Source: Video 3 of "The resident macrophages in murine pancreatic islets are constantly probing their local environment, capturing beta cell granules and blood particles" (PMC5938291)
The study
The authors image live islets taken from non-diabetic mice by two-photon microscopy, and use electron microscopy and T cell assays, to study how resident macrophages relate to beta cells and blood vessels.

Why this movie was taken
To look at macrophages together with material injected into the blood. Mice received intravenous 50 nm fluorescent microparticles and DyLight 594 tomato lectin; islets were harvested 10 min later and kept in a heated chamber in CO2-independent medium. Blue: GFP, macrophages (Cx3cr1+/GFP mice according to the text; the video caption says CD11c+ macrophages, so the exact reporter is slightly unsure). Red: tomato lectin, blood vessels. Green/white: microparticles. Pink is where red and blue overlap in the view. Left: boxed 3D view, 50 µm scale bar. Right: empty at first; two close-ups, without their own labels or scale, are present by the end. Printed clock in h:min, 0:00 in the first frame and 1:20 in the last; frame interval not stated for this movie.

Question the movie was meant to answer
How do the macrophages behave relative to the vessels and the injected microparticles, and where are the particles over time?

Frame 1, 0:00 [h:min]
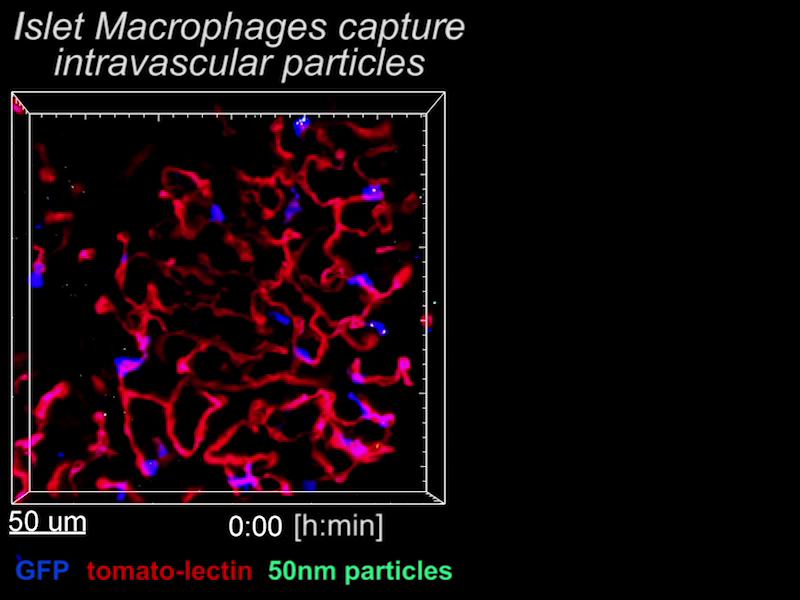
The islet is a ball of endocrine cells, mostly insulin-secreting beta cells, threaded by a dense capillary bed that brings them glucose and carries hormone away. The endocrine cells are unlabelled and presumably fill the dark meshes between vessels. Tomato lectin given in the blood binds sugars on the endothelial surface, so the winding, looping network it marks was perfused while the mouse was alive. The GFP-positive cells are resident macrophages, phagocytes that could sample the blood as well as the tissue around them. The 50 nm particles test this: they entered through the circulation, so particles in a macrophage imply access to vessel contents, by processes reaching the lumen or by uptake of particles that crossed the endothelium.

At 0:00 roughly twenty macrophages are scattered through the network, most lying along or against capillaries, and many overlap the lectin signal, although overlap in a 3D view does not prove contact. A few, near the upper edge and on one side, already carry bright particle spots, while sparse specks lie away from any macrophage. Some uptake therefore probably occurred in the ten minutes before harvest. With blood flow now stopped, the movie can show whether macrophages extend, move, keep their cargo or collect remaining particles.

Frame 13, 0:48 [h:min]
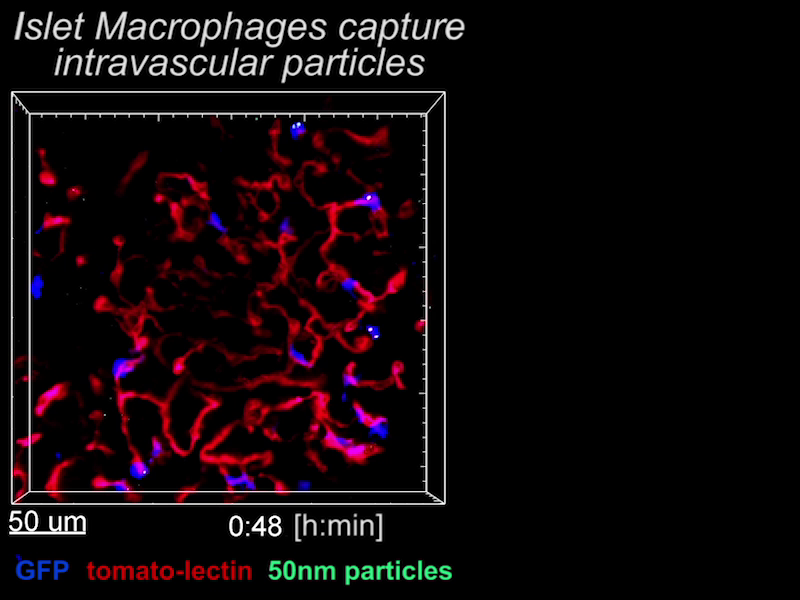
Most macrophages behave as resident cells: over 48 minutes they keep their station on the same stretch of capillary, changing shape rather than travelling. Two cells are exceptions. The one at the upper centre draws in its elongated body and shifts about 13 µm by 0:24, settling as a small patch against the vessel below it. A small GFP-positive cell on a thin capillary outside the dense mesh slides along it by 0:24, appears larger beyond the capillary's end at 0:32, about 18 µm further, and is out of view by 0:40. If this is one cell, it moved at roughly 2 µm/min and may be a migrating macrophage or a monocyte; patrolling monocytes also express CX3CR1 and crawl along vessels [PMC8485030]. One cell in the central mesh shrinks from view by 0:24; it may have left the imaged depth, so this is not evidence of death.

Cargo is retained. The cells near the upper edge and along one side still hold compact, bright particle spots, as expected if particles sit in endosomes or phagosomes, though these frames cannot prove internalisation. One perivascular macrophage near the lower edge, with at most a faint point at the start, shows a bright spot from about 0:32 onward. It may have captured a lingering particle, or particles already inside may have gathered or come into focus. No macrophage process is clearly seen entering a lumen.

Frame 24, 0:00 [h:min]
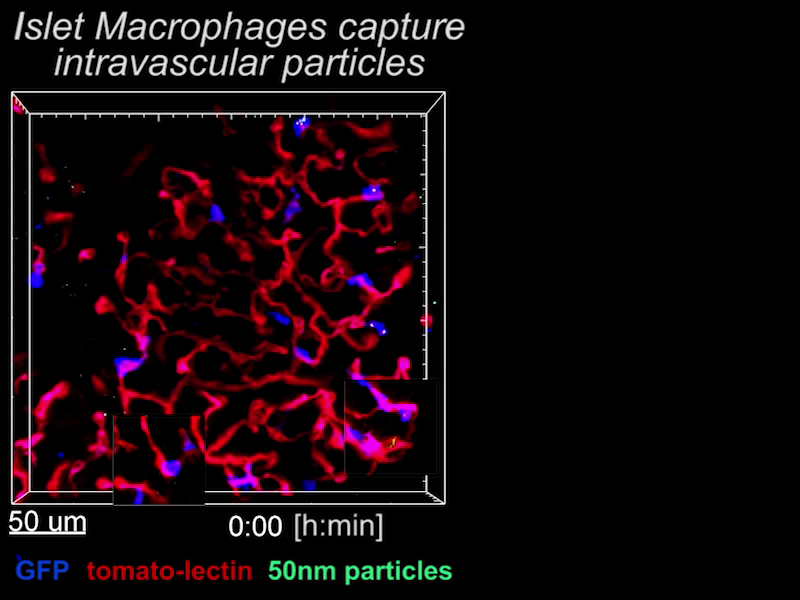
From 0:48 to 1:20 most macrophages stay at their vessel-side posts and keep probing locally, so the resident behaviour largely holds for the full 80 minutes. One near the upper left of the mesh stretches into a bent, elongated form by 1:20, and one in the lower-right perivascular cluster takes on a ragged edge of short projections, probably from actin-driven membrane extension. Most particle-bearing cells still hold their spots, including the lower-edge cell, and none is seen migrating away with cargo. The exception is a capillary-bound cell below the upper edge: its spot is bright from 0:40 to 1:04 but fades to a small, faint point by 1:20, so its cargo may have dispersed, dimmed or left the focus.

The clock then returns to 0:00, so the changed shapes are a replay, not a reversal. Two macrophage sites are now singled out. At the lower edge, the cell sits on a capillary without an obvious large particle spot. In the lower-right cluster, particle signal overlaps lectin beside the macrophages, suggesting particles at or inside the vessel, within possible reach of these cells. Whether they take them up is what the replay can test.

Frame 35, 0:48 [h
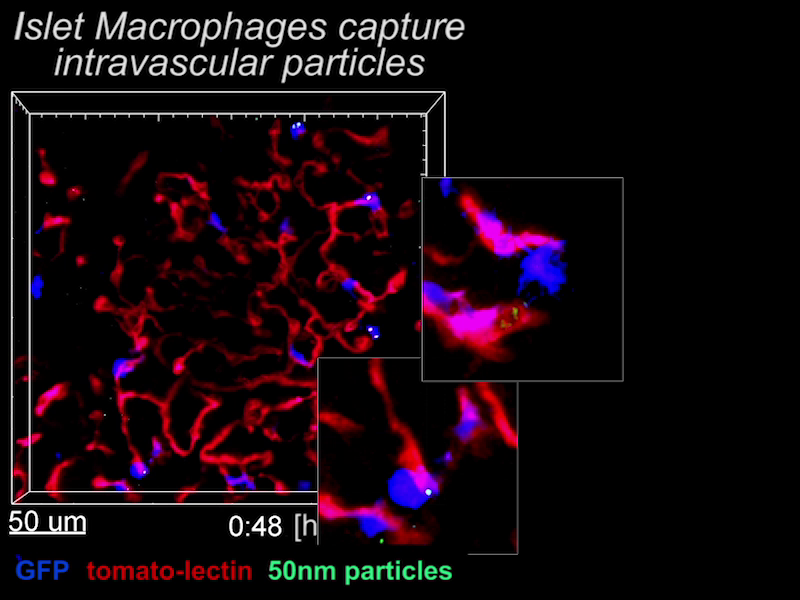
The two perivascular macrophages now look like two stages of sampling the vessel: one holds cargo, while the other reaches toward particles it has not visibly taken. The lower-edge cell has no bright spot through 0:24. A compact one appears by 0:32, where the cell overlaps lectin, and stays with it to 0:48 as the body rounds up beside the capillary. Abrupt onset and persistence favour capture at the vessel over slow gathering of internal particles, although entry into focus remains possible. A 50 nm particle is below optical resolution, so the bright spot is probably a cluster.

In the lower-right cluster, one macrophage enlarges beyond the zoom of the close-up, and from 0:40 it spreads a ragged fringe of projections into the gap facing the particle-bearing vessel. Actin-driven protrusion probably powers this; whether particles attract it is unknown. The particles remain largely on the lectin-marked vessel, so uptake there is not yet shown.

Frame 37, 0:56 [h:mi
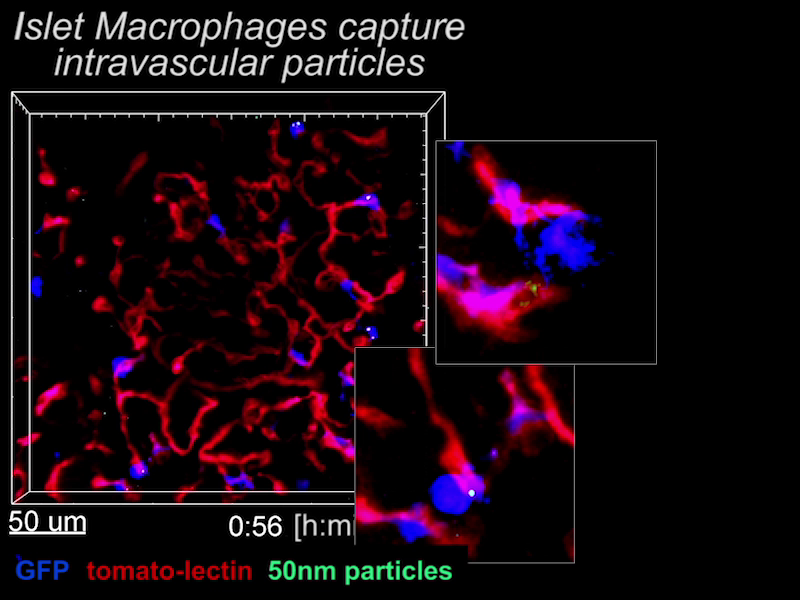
The macrophage in the lower-right cluster is closing the gap to the particles: its ragged fringe opens into several thin branches by 0:56. One reaches the edge of the particle cluster on the neighbouring vessel while the body stays against its original capillary, so this cell appears to bridge two vessels. A separate branch hangs into the gap from the GFP-covered part of the original capillary and may belong to another cell. Branching on several sides looks more like general surveying than a directed response to particles. Thin protrusions like these are usually built by actin polymerisation, and appearing within about eight minutes suits that. The particles still sit over lectin, with none visibly carried back toward the cell body, so this is apparent contact rather than proven capture. Whether the branch crosses the endothelium cannot be resolved here.

The lower-edge macrophage stays rounded and keeps its single spot on the side where it overlaps the vessel. That persistence weakens the idea of a passing particle, but the cargo has not moved deeper into the cell body, so it could be firmly bound at the surface or held in a nearby endosome.

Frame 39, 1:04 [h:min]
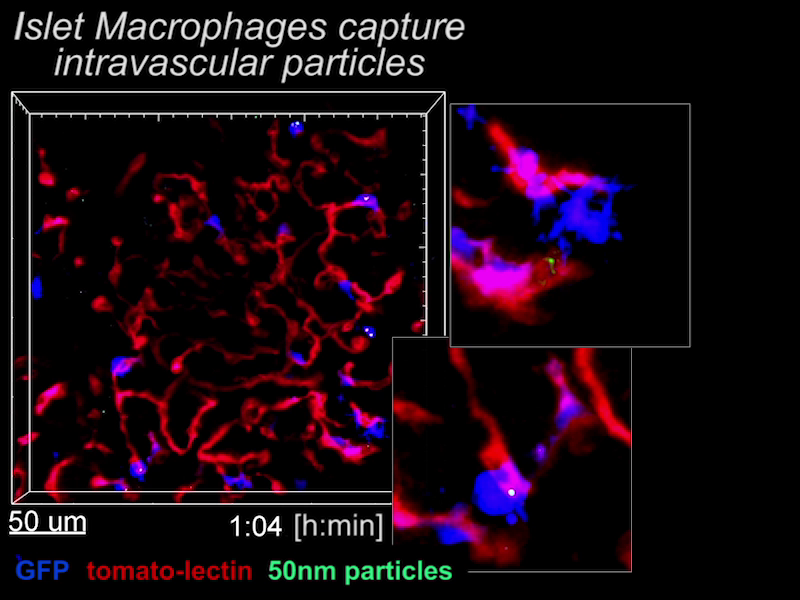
The lower-right macrophage keeps its contact with the particle-bearing vessel while remodelling the rest of its surface. Its fine fringe resolves into fewer, thicker, angular projections, some pointing away from the particles, which again suits general surveying. The branch facing the vessel persists, its tip still at the edge of the particle cluster. There the particle signal changes from scattered specks to a more compact bright patch beside the tip, with weaker signal left further along the vessel. The process may be gathering particles, but regrouping within the lumen or a slight focus shift would look similar. No particle signal is visible in the cell body, so uptake remains unproven.

The lower-edge macrophage starts probing again, pushing out short, blunt projections next to its loaded side, probably by local actin assembly. Its single spot stays within the lectin overlap but lies slightly further in from the rim, by about 1 µm. The cell can therefore reshape its membrane without losing its cargo, and the small shift suits a firmly bound particle or one in a nearby endosome.

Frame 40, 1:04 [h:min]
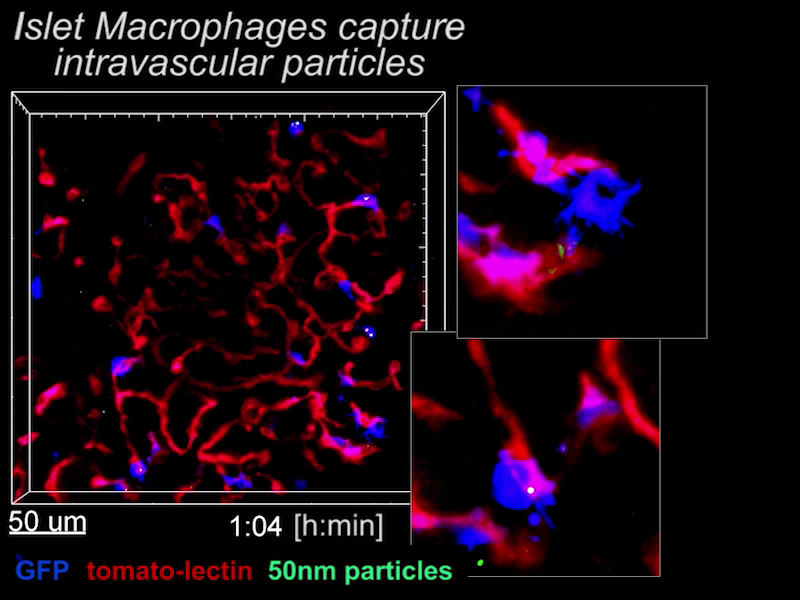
The lower-right macrophage keeps its process at the particle-bearing vessel while pulling the rest of its surface into a more compact body with pointed projections. The particle patch beside the tip is now a dimmer streak, and a few faint specks overlap the process itself. This brings some particles into apparent contact with the cell, but the change from patch to streak weakens the earlier idea of steady gathering. The cell body still shows no particle signal, so uptake remains unproven.

The lower-edge macrophage extends its blunt projections a little further beside the vessel, while its spot stays on the lectin-overlapping side, again favouring stable retention. Its perivascular neighbour shortens from an elongated to a triangular form as the vessels keep their course, so this is probably process retraction, though loss of focus is possible. The close-ups advance twice for each eight-minute clock step, so these rearrangements probably took about four minutes, a plausible pace for actin-driven retraction.

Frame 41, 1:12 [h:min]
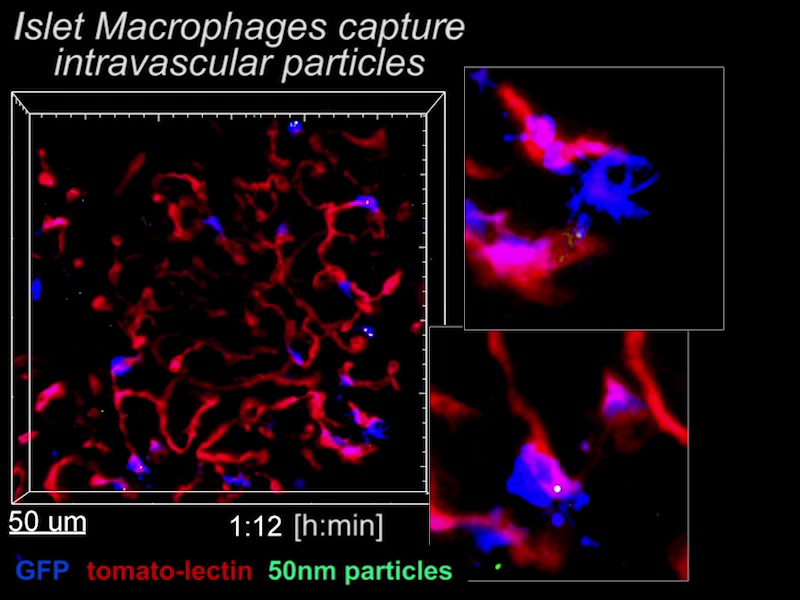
The lower-right macrophage now gives the strongest hint so far that it takes particles from the vessel. Its process stays at the lectin-marked wall, and the faint specks on it at 1:04 give way to one compact, bright spot overlapping its tip, while the particle streak beside it dims and breaks up. Particles are probably being bound and clustered at the tip, which partly revives the gathering idea. A shift in focus or chance overlap in depth could look similar, and nothing has reached the cell body. Away from the vessel, the same cell throws out long, curved projections around a dark, unlabelled space, probably actin-driven ruffles or arms; what they surround is unknown.

The lower-edge macrophage changes from rounded to angular and extends its blunt projections, with small GFP-positive pieces beyond them that may be process tips joined by strands too thin to see. Its spot remains on the lectin-overlapping side, so retention outlasts another change of shape.

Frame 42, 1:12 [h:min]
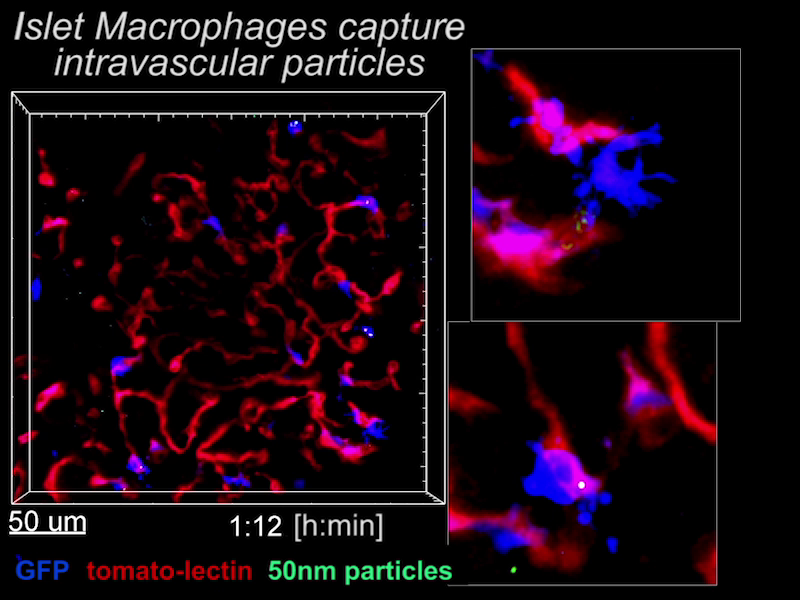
The lower-right macrophage holds its process at the particle-bearing vessel while quickly rebuilding its free side, probably within about four minutes, since the close-ups advance twice per clock step. The curved arms that nearly encircled a dark space open into separate, finger-like projections, which argues against a phagocytic cup closing around a target and fits exploratory, probably actin-driven protrusion.

At the vessel, the compact spot on the process tip becomes dimmer and breaks into several specks clustered around and over the tip, with another fragment still on the lectin-marked vessel. My earlier reading of particles being bound and concentrated there is therefore weakened: contact persists, but clustering is not steady and no cargo has reached the cell body. Loosely held particles or a focus shift could both explain this.

The lower-edge macrophage keeps its single spot beside the vessel as its outline becomes rounder, so retention still holds. A thin point reappears above its triangular neighbour, but it is mainly lectin-marked with little GFP, so it may be vessel or lectin on the cell rather than a fresh process.

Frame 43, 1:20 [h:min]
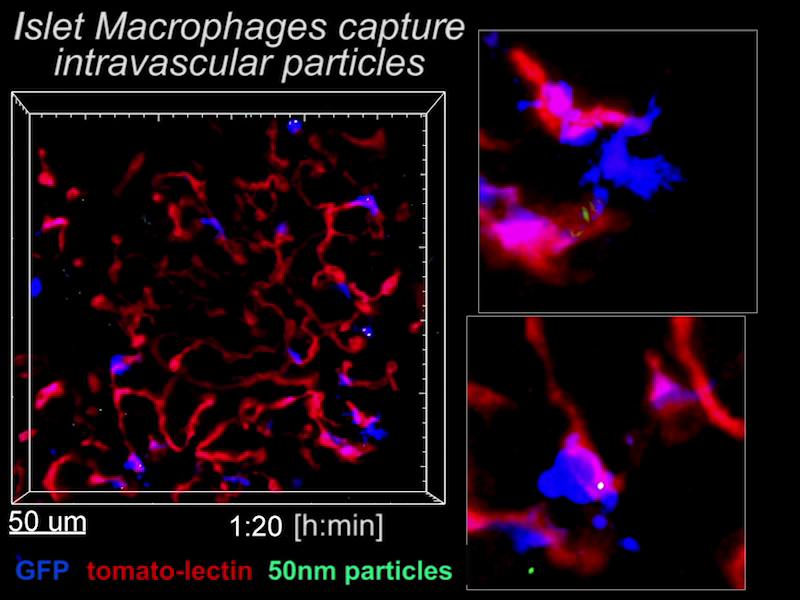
The lower-right macrophage keeps its foothold on the particle-bearing vessel to the end, while its free side changes again: the separate fingers merge into a broad, ragged sheet, and one arm now lies against the opposite capillary. Such turnover probably reflects continual actin assembly and retraction. At the vessel, the specks that overlapped the process tip are gone; an elongated fragment lies beside it and a curved one further along, both over lectin. None has reached the cell body, so this cell shows lasting contact, not demonstrated uptake.

The lower-edge macrophage smooths into a lobed, rounder form and still holds its spot on the vessel-overlapping side. About 48 minutes of retention since 0:32 makes it the better case for capture, though internalisation remains unproven.

Its triangular neighbour extends GFP signal toward and apparently past the adjacent capillary, while the thin point above it remains mainly lectin-marked.

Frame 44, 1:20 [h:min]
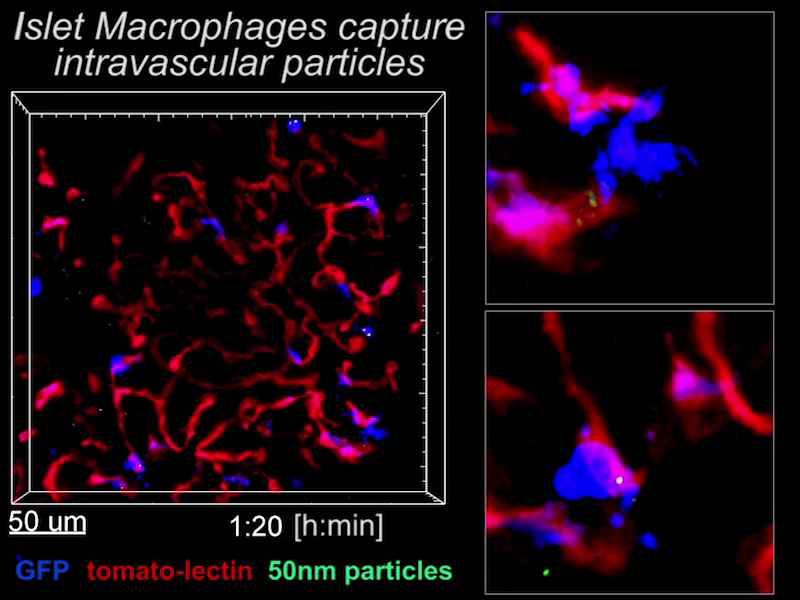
The lower-right macrophage ends the movie braced between two capillaries, with its contacts broadening while its free edge keeps turning over. The narrow, beaded process toward the particle-bearing vessel becomes a thicker stalk, and the arm on the opposite capillary widens. Meanwhile the ragged sheet draws into blunter lobes with one thin projection, probably through continued actin remodelling. The particle fragments regroup into compact specks beside the stalk's tip, still over lectin and with none in the cell body. Contact therefore seems durable, but transfer into this cell remains unproven.

The lower-edge macrophage smooths into two rounded lobes and keeps its bright spot on the vessel-overlapping side, still the better case for capture. A separate particle spot nearby stays away from any macrophage body, so particles within the neighbourhood are not all collected.

The triangular neighbour's GFP signal beyond its capillary largely fades, so my suggestion that it extended past that vessel is weak. The close-ups run half a clock step ahead of the overview here, so these changes probably took about four minutes.

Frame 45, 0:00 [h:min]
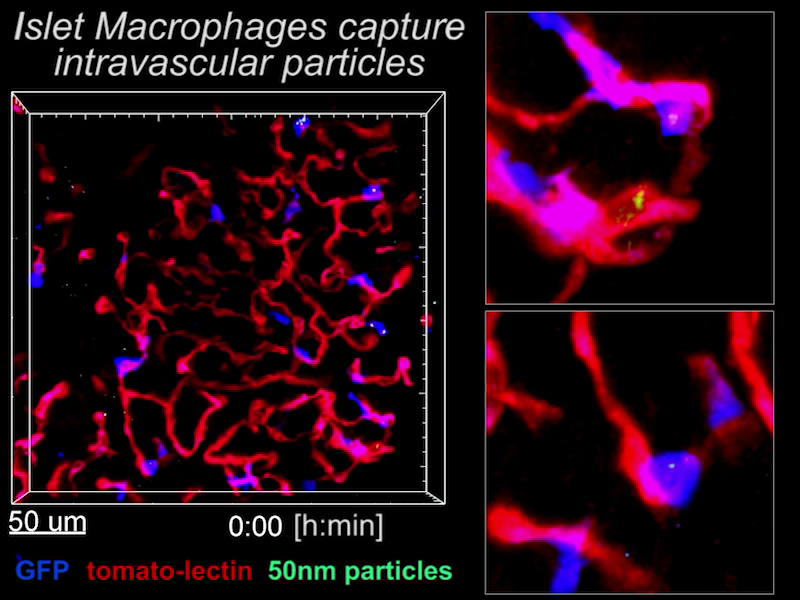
The clock has returned to 0:00, so this is another replay, not macrophages retracting, but it lets start and end be compared directly. The lower-right macrophage begins as a compact cell tucked against a capillary bend. Over 80 minutes its GFP area facing the gap grows roughly sevenfold and it sends a stalk to the opposite vessel, probably by actin-driven protrusion. The particle cluster already lies within that vessel's lectin-marked outline at the start, so the macrophage comes to the particles rather than carrying them there.

Both featured cells show a small pale spot over the body at 0:00. In the lower-edge cell it includes clear particle signal, but only about a fifth of that in the later spot, so some uptake may precede imaging. In the lower-right cell the spot is mostly lectin with weak particle signal, perhaps lectin the cell has bound or taken up.

By the end, particle signal on the vessel has dropped to about a third of its starting level, but lectin there fades even more. Bleaching, drift in depth or loss from the vessel could explain this, so it is not evidence that the macrophage removed the particles.

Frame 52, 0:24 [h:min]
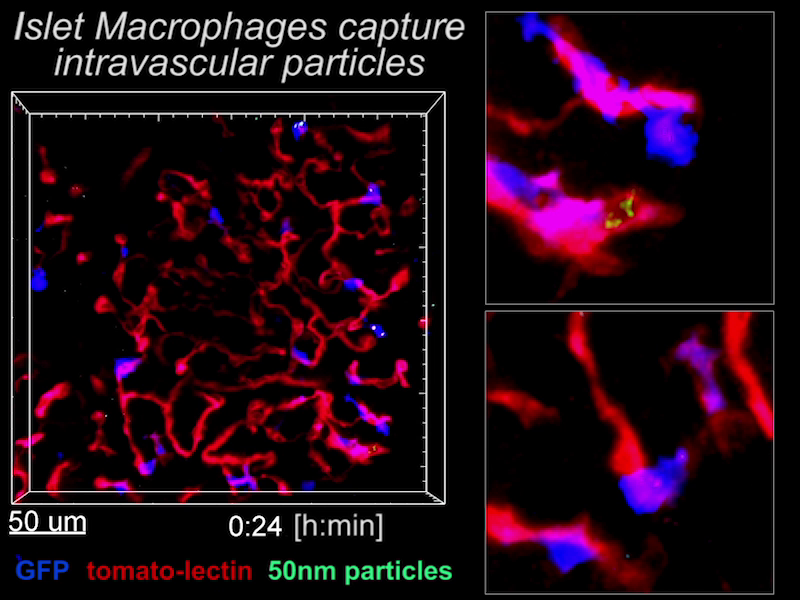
The lower-right macrophage starts spreading at once: its gap-facing GFP area has clearly grown by 0:08 and has at least tripled by 0:24, as the compact body pushes away from the capillary bend and broadens into a lobed edge facing the gap. Its vessel-side base stays put, so this is protrusion from an anchored cell, probably driven by actin, and it begins well before the 0:40 fringe I described earlier. Across the gap, the particles shift among small clumps but stay over lectin, and their signal does not yet decline. Strong GFP overlap on that vessel suggests a second macrophage already beside them, which could have access without crossing the gap.

The lower-edge macrophage goes from rounded to angular and sends a blunt projection away from its capillary. Its triangular neighbour lengthens into a fork-tipped cell, while a third perivascular cell shortens its long process, so probing is not synchronised.

The particle component of the pale spots over both featured cells fades by 0:24, weakening my suggestion of stable cargo loaded before imaging; quenching, dispersal or focus could explain it.

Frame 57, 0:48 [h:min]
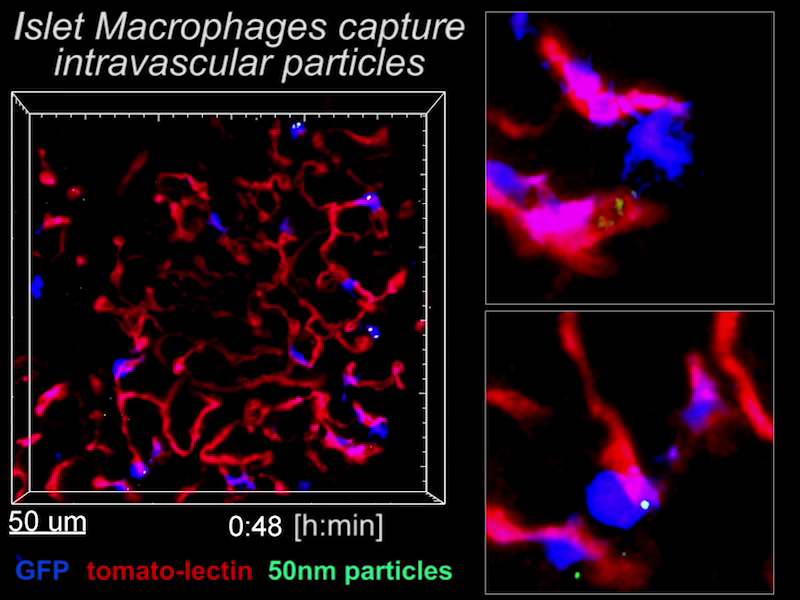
The lower-edge macrophage acquires its bright particle spot as it reorganises around its capillary contact. The spot appears at full strength at 0:32, over the cell body rather than at a process tip. By 0:48 the body has rounded and bulged away from the vessel, while the spot stays on the lectin-overlapping side, so the cargo seems anchored near that contact. The cell's outward projection thins into separate GFP-positive pieces, probably by retraction. A second particle spot, outside any macrophage body, appears one close-up step later, about 0:36, which leaves a focus change or loose particles arriving as alternatives to capture.

Around 0:40 the forked neighbour withdraws its GFP signal from its upper end, exposing a lectin-marked stub. This supports reading that point as vessel the cell had been covering.

The lower-right macrophage roughens into a fringe from 0:32, and by 0:48 fine GFP-positive tips lie close to the particle-bearing vessel, one with a pale speck that may be a particle. Particle signal on that vessel is already declining by then, before any clear contact, so the decline is unlikely to reflect uptake by this cell. The main clumps stay over lectin, so only approach is shown.

